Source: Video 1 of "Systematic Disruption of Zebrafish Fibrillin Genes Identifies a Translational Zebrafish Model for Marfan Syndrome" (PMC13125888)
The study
The authors disrupt the three zebrafish fibrillin genes (fbn1, fbn2, fbn3) with CRISPR/Cas9 and examine the development and function of the heart and vessels.

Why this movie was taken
It belongs to a set of four comparing wild-type and fbn3 mutant embryos, each given either 10 mM 2,3-butanedione monoxime (BDM), a myosin inhibitor used to inhibit cardiac contraction, or 1% DMSO vehicle. If Video 1, this is the wild-type, BDM-treated embryo, filmed by fluorescence in the region of the caudal vein. The listed line is Tg(kdrl:GFP), which labels endothelial cells green. The video title says 2 days postfertilization, its description 24 hours. Single panel; frame interval and scale not given.

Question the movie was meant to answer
What does the caudal vein region look like in a wild-type embryo treated with BDM, and is anything moving there?

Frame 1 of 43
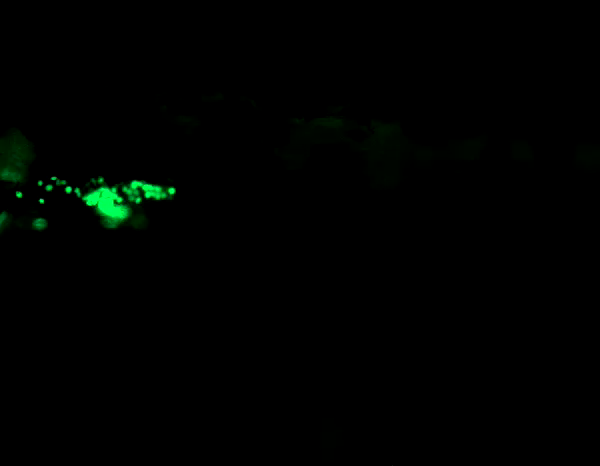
The system is probably the circulation in the ventral tail of a zebrafish embryo, where the caudal vein collects blood arriving from the dorsal aorta and returns it toward the heart; the site rests on the uncertain identification of the video, because no vessel wall or body landmark is resolved. At about 24 hours, endothelial cells of this vein are still sprouting and fusing into a plexus (PMC8564058); by two days it is usually perfused. Fibrillins build extracellular microfibrils, and the study asks how losing them affects heart and vessels. BDM inhibits myosin, so cardiomyocytes should contract weakly or stop, removing the pressure that drives flow; in other zebrafish work, 6 mM or more abolished blood flow in every embryo (PMC406391). Because it can also reach non-cardiac myosins, changes in the vein need not come only from lost flow.

Here the labelled cells look rounded and separate at the edges, and they crowd into a dense mass with a looser cluster on one side and scattered single cells on the other. That suits pooled blood cells better than endothelium, which in a kdrl:GFP embryo should outline continuous tubes. Two companion movies of the same format point the same way: there the label fills the lumens of aorta and vein and streams along them, as a blood-cell reporter would. The cells are therefore probably erythrocytes, perhaps globin:GFP, although rounded endothelial or other attached cells remain possible. The signal saturates in the mass, so individual cells there cannot be counted. Crowding would fit stalled circulation, but one frame cannot show whether the cells are moving or whether the heart has stopped.

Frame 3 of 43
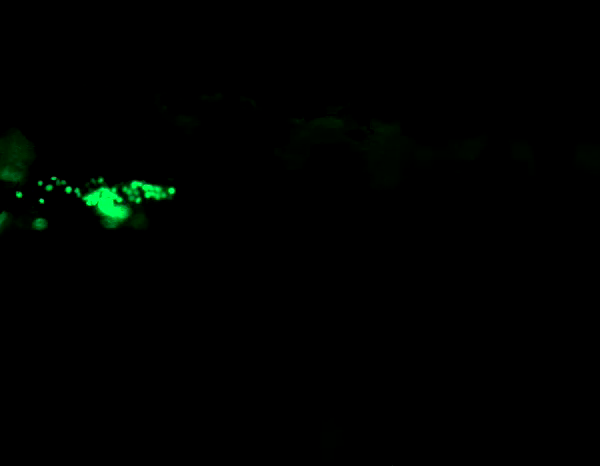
The labelled cells did not move over these three frames. The isolated cells beside the mass, which would be the first to drift if plasma were flowing past them, keep their positions and spacing, and the packed cells show no back-and-forth shift of the kind a heartbeat would impose.

If these are erythrocytes, they are probably sitting in blood with little or no pressure driving it, as expected when BDM stops cardiomyocyte contraction. Cells of this size barely diffuse, so without flow they should simply stay put. Stillness does not settle their identity, though: endothelial cells anchored in the vessel wall, or blood cells stuck to it, would look the same. The tail also does not twitch, which fits BDM acting on skeletal muscle too, but embryos often rest or are anaesthetised. With the frame interval unknown, very slow or intermittent flow cannot yet be excluded.

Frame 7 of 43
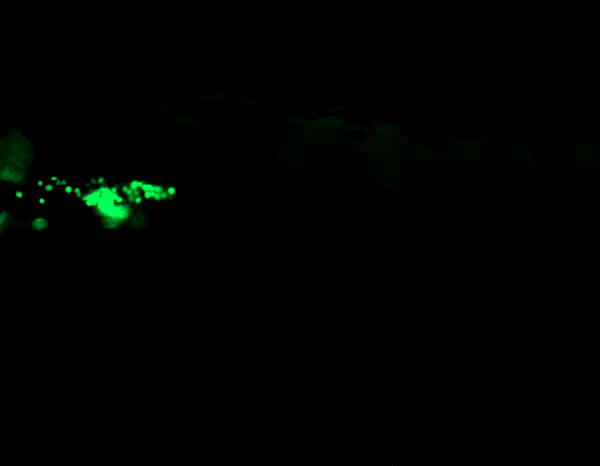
The labelled cells still did not move over these four further intervals. No cell leaves or joins the dense mass: the single cells trailing from it, the looser cluster beside it and the small dark gaps between packed cells all keep their arrangement.

The longer stillness weakens the idea of intermittent flow, because a weakly beating heart would probably rock the loose cells back and forth even if it could not drive them along the vein. That argument holds only if the cells are loose in a vessel connected to the heart, which has not been shown. If these are erythrocytes in such a vessel, the blood here is in stasis, consistent with BDM blocking cardiomyocyte myosin. A local blockage, or cells stuck to the vessel wall or lying outside it, would also hold them still while the heart beat, and the heart itself is not visible. Very closely spaced frames could still hide slow drift. Stillness also adds nothing on identity, since anchored endothelial cells would look equally still.

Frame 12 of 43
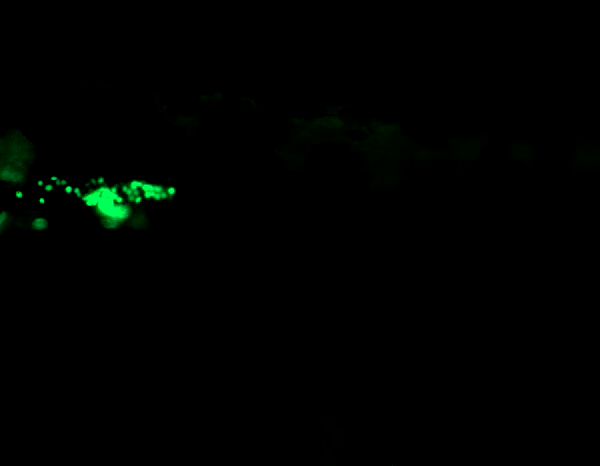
The labelled cells again stayed where they were within this interval. The single cells trailing from the mass, the looser cluster on its other side, and the notch and narrow gap within the mass all keep their arrangement, with no cell leaving, arriving or rocking in place. If these are erythrocytes in an open vessel, the blood has remained in stasis throughout the movie so far, as expected if BDM has blocked cardiomyocyte contraction.

This evidence comes from the resolvable cells at the edges; the saturated core could hide small internal movements. Flowing blood looks quite different in two companion movies of the same study, where the labelled stream in the aorta and vein rearranges within a few frames, so flow of that kind would have been obvious here. Those embryos also hold a few round labelled cells that stay put beside the moving stream, however, so stillness alone cannot distinguish a stopped heart from a local blockage, or free erythrocytes from attached cells. Only a view of the heart or the vessel walls would separate these.

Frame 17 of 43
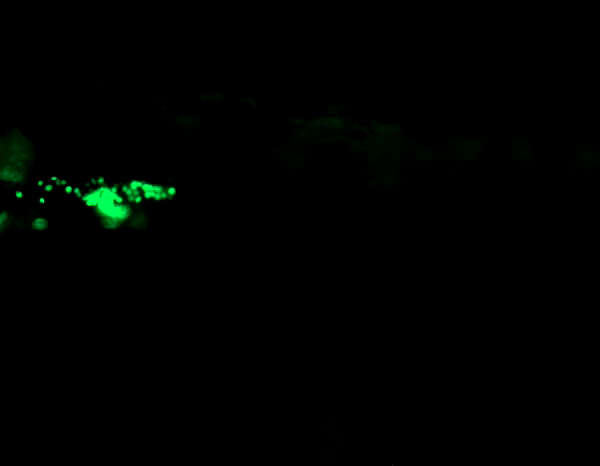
The labelled cells show no flow, rocking or exchange with the dense mass between frames 12 and 17. If they are erythrocytes, the blood here is still in stasis, consistent with BDM suppressing the heartbeat, though the heart is out of view.

One cell has nevertheless begun to shift: the lone cell set apart from the trail has crept toward it by about a sixth of its diameter since the first frame, while most neighbours hold within a few hundredths to a third of that distance. A current would have carried the others too, so this is more likely a free cell diffusing in still plasma or a cell moving on its own; the shift is still near the limit of resolution. The cells put out no visible protrusions. That agrees with passive blood cells but is weak evidence against endothelium: sprouting endothelial cells typically remodel over minutes, and this interval may last only seconds.

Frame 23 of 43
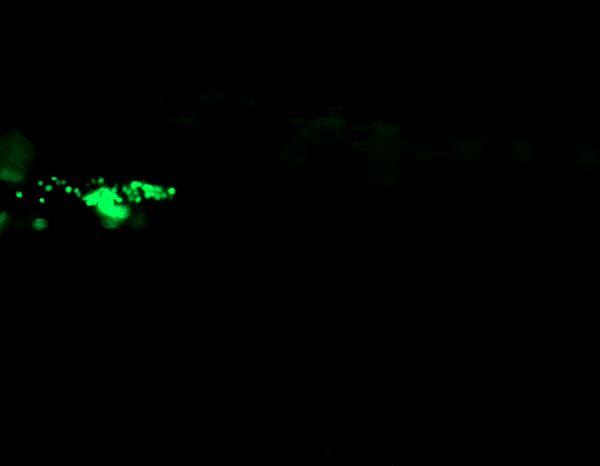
The labelled cells remained at rest between frames 17 and 23. The single cells strung out from the mass, the small cells above it and the looser cluster beside it keep the same neighbours, and the notch and narrow cleft in the mass neither open nor close. The lone cell apart from the trail hardly advanced in this interval, so its creep is not steady. The faintly fluorescent tissue around them is equally steady, so there is no sign of a muscle twitch or a transmitted pulse.

Just past the middle of the movie, this remains what stalled blood would look like if these are erythrocytes. BDM block of cardiomyocyte myosin is a good candidate cause, but only on condition that this is the BDM-treated embryo, which the frames do not show. Any pulse reaching these cells would have to be too small to resolve here. The extra frames do not separate a stopped heart from a local obstruction or attached cells.

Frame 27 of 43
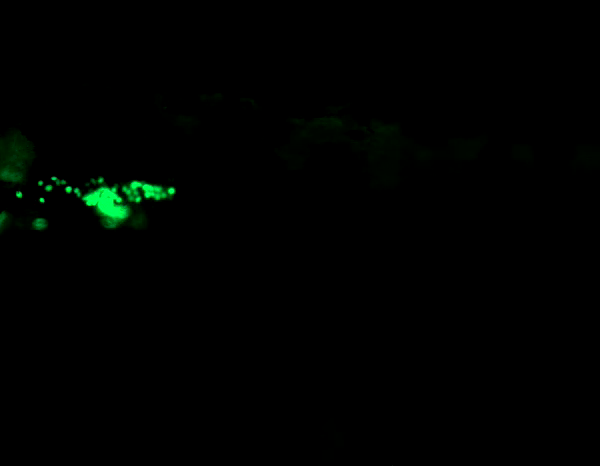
The labelled cells show no flow through frame 27. The single cells of the trail keep their places, the looser cluster holds the same packing, and the small cell at the mouth of the notch neither joins the mass nor pulls away. The lone cell apart from the trail resumed its slow creep and now lies about a quarter of a diameter from where it started. If these are erythrocytes, the stasis continues with no sign of the heart regaining even a partial beat. In other zebrafish embryos, blood flow stopped by BDM resumed once the drug was washed out (PMC8564058), so recovery would not be expected while it is still present.

The cells do not visibly settle or clump further either, so any pooling that formed the mass probably happened before filming, or is too slow to see here. A stopped heart, a local blockage and attached cells all remain possible.

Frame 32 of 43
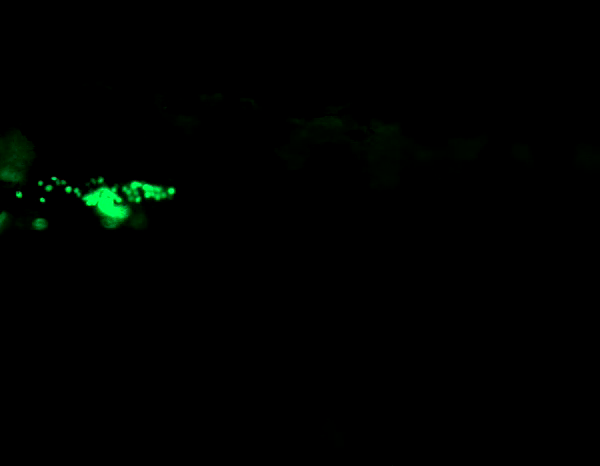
The labelled cells remained free of flow or pulse through frame 32: the trail cells, the looser cluster and the small cell at the mouth of the notch keep their arrangement. The lone cell apart from the trail crept a little further, to nearly a third of its diameter from its starting place, without any neighbour following it.

Embryo age matters too, because BDM need not be the only reason for stillness. In other zebrafish work, primitive erythroid cells lie in the intermediate cell mass at 24 hours and have entered the dorsal aorta and begun to circulate by 28 hours (PMC10415360). If this embryo is 24 hours old, some erythroid cells may never have entered the flow. The two companion movies with flow make age alone a weaker explanation: if they are the vehicle-treated siblings, blood is already streaming through aorta and vein at this stage. BDM given before circulation began could still have kept cells from ever being swept away. These frames cannot tell stalled blood from cells not yet released.

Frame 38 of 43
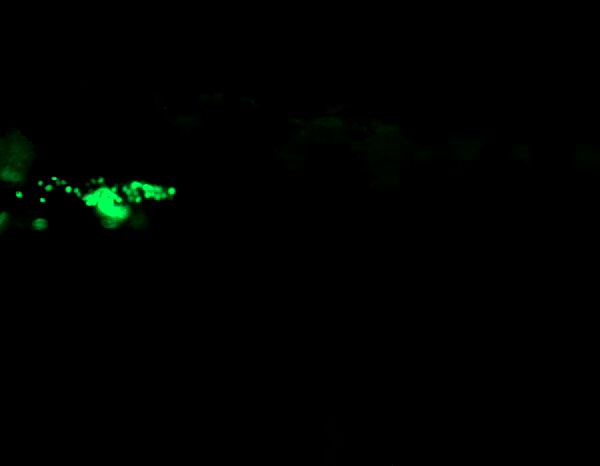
The labelled cells stayed at rest through frame 38. The trailing single cells, the looser cluster with the lone cell at its tip, and the small cell at the mouth of the notch all keep their places and neighbours, without drift or pulse, and the separate cell that had been creeping toward the trail hardly moved further. If these are erythrocytes in an open vessel, the blood is still in stasis, and BDM block of cardiomyocyte myosin remains a likely cause if this is the treated embryo.

Such an arrest need not mean a dying embryo. In other work, zebrafish this young get enough oxygen through the skin that a failed circulation is not fatal in the first week (PMC10721208), and their small size lets them survive for an extended period without a heartbeat or flow (PMC10801847). These frames cannot confirm viability, however, because no heartbeat is in view and the tiny creep of one cell could be passive.

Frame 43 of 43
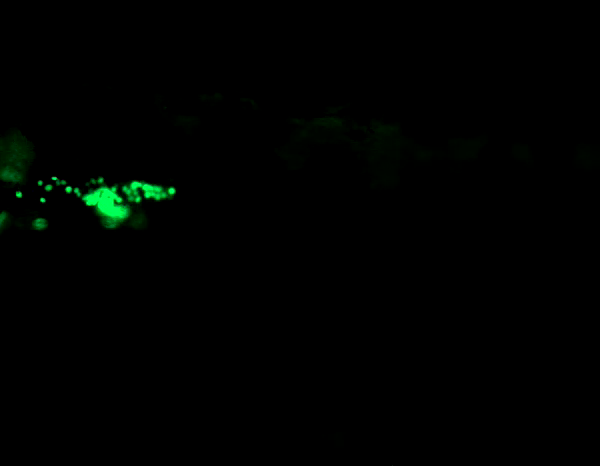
The labelled cells show no flow or pulse to the last frame: the trailing single cells, the looser cluster and the small cell at the mouth of the notch all keep their places. Nothing streams through this region during the movie. The one clear displacement is that of the lone cell apart from the trail, which ended about a third of its diameter from its starting place; its neighbours moved half as far or less and in different directions, which points to individual wandering rather than a current or drift of the embryo. If these are erythrocytes in an open vessel, they are in stasis, which is what a heart with its myosin blocked by BDM should produce.

The treatment is known only through the uncertain identification of the video; if this is another embryo from the study, a heart or vessel defect could also stop flow. Even for a wild-type embryo in BDM, this movie alone could not say anything about fibrillin. Two of the three companion movies examined show streaming blood and the third a still, crowded mass like this one, which fits a pattern of vehicle and BDM, but their genotypes and treatments are not labelled either.

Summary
In a zebrafish embryo, contracting cardiomyocytes drive blood out through the aorta and back through the caudal vein. BDM inhibits myosin, so it should weaken or stop the heart and leave erythrocytes stranded; in other zebrafish work, 6 mM or more abolished flow in every embryo (PMC406391). The labelled cells here are rounded and separate at the edges of a dense mass, and in two companion movies the label streams inside aorta and vein, so they are probably erythrocytes, although some could be attached cells of another kind. From frame 1 to frame 43, the mass, the looser cluster beside it and almost all the single cells kept their arrangement, without streaming, pulsing or exchange. A lone cell apart from the trail crept toward it by about a third of its diameter. The likely state is stasis, consistent with BDM arrest, but a local blockage, attached cells or erythroid cells not yet released into flow would look similar. The frame interval is unknown, so these times cannot be given in seconds.

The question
The movie answers this partly. The region holds a crowded mass of labelled cells, a looser cluster on one side and scattered single cells on the other, but no vessel outline. Nothing flows or pulses: frames 1, 7, 23, 32 and 43 show nearly the same arrangement, apart from the slow creep of one cell. The absence of visible flow is therefore clear for this field and period, and the flow seen in two companion movies would have been obvious here. If those are the vehicle-treated siblings, circulation was already established at this age, which makes BDM the stronger explanation. The movie cannot confirm that the site is the caudal vein, that the embryo is wild type, or that BDM caused the stillness, because the heart is out of view and none of the movies is labelled.

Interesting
First, the lone cell creeps by about a third of its diameter (frames 1 to 43), unevenly, while its neighbours move half as far or less and not in a common direction. It could be a free cell diffusing in still plasma, or a migrating cell, with others attached or packed. Confidence is moderate that it moved, low on why. Tracking at higher magnification with a known frame interval would test it.

Second, the single cells are scattered rather than in file (all frames). They may lie in a broad venous space or outside a vessel, which would make haemorrhage an alternative to stasis; in the companion movies, too, some round labelled cells stay still beside flowing blood. Confidence in the scatter is high, in its meaning low. A red endothelial reporter with globin:GFP, imaged confocally, would show whether vessel walls enclose them.

Third, the cells are very unevenly distributed, with one dense mass (all frames). They could have pooled as flow failed, or be erythroid cells never released: in other work these cells enter the aorta only between 24 and 28 hours (PMC10415360), so BDM given before then might have kept them in place. Confidence is moderate that crowding preceded filming, low on cause. Filming before BDM, during treatment and after washout, which restores flow in other embryos (PMC8564058), would separate these.

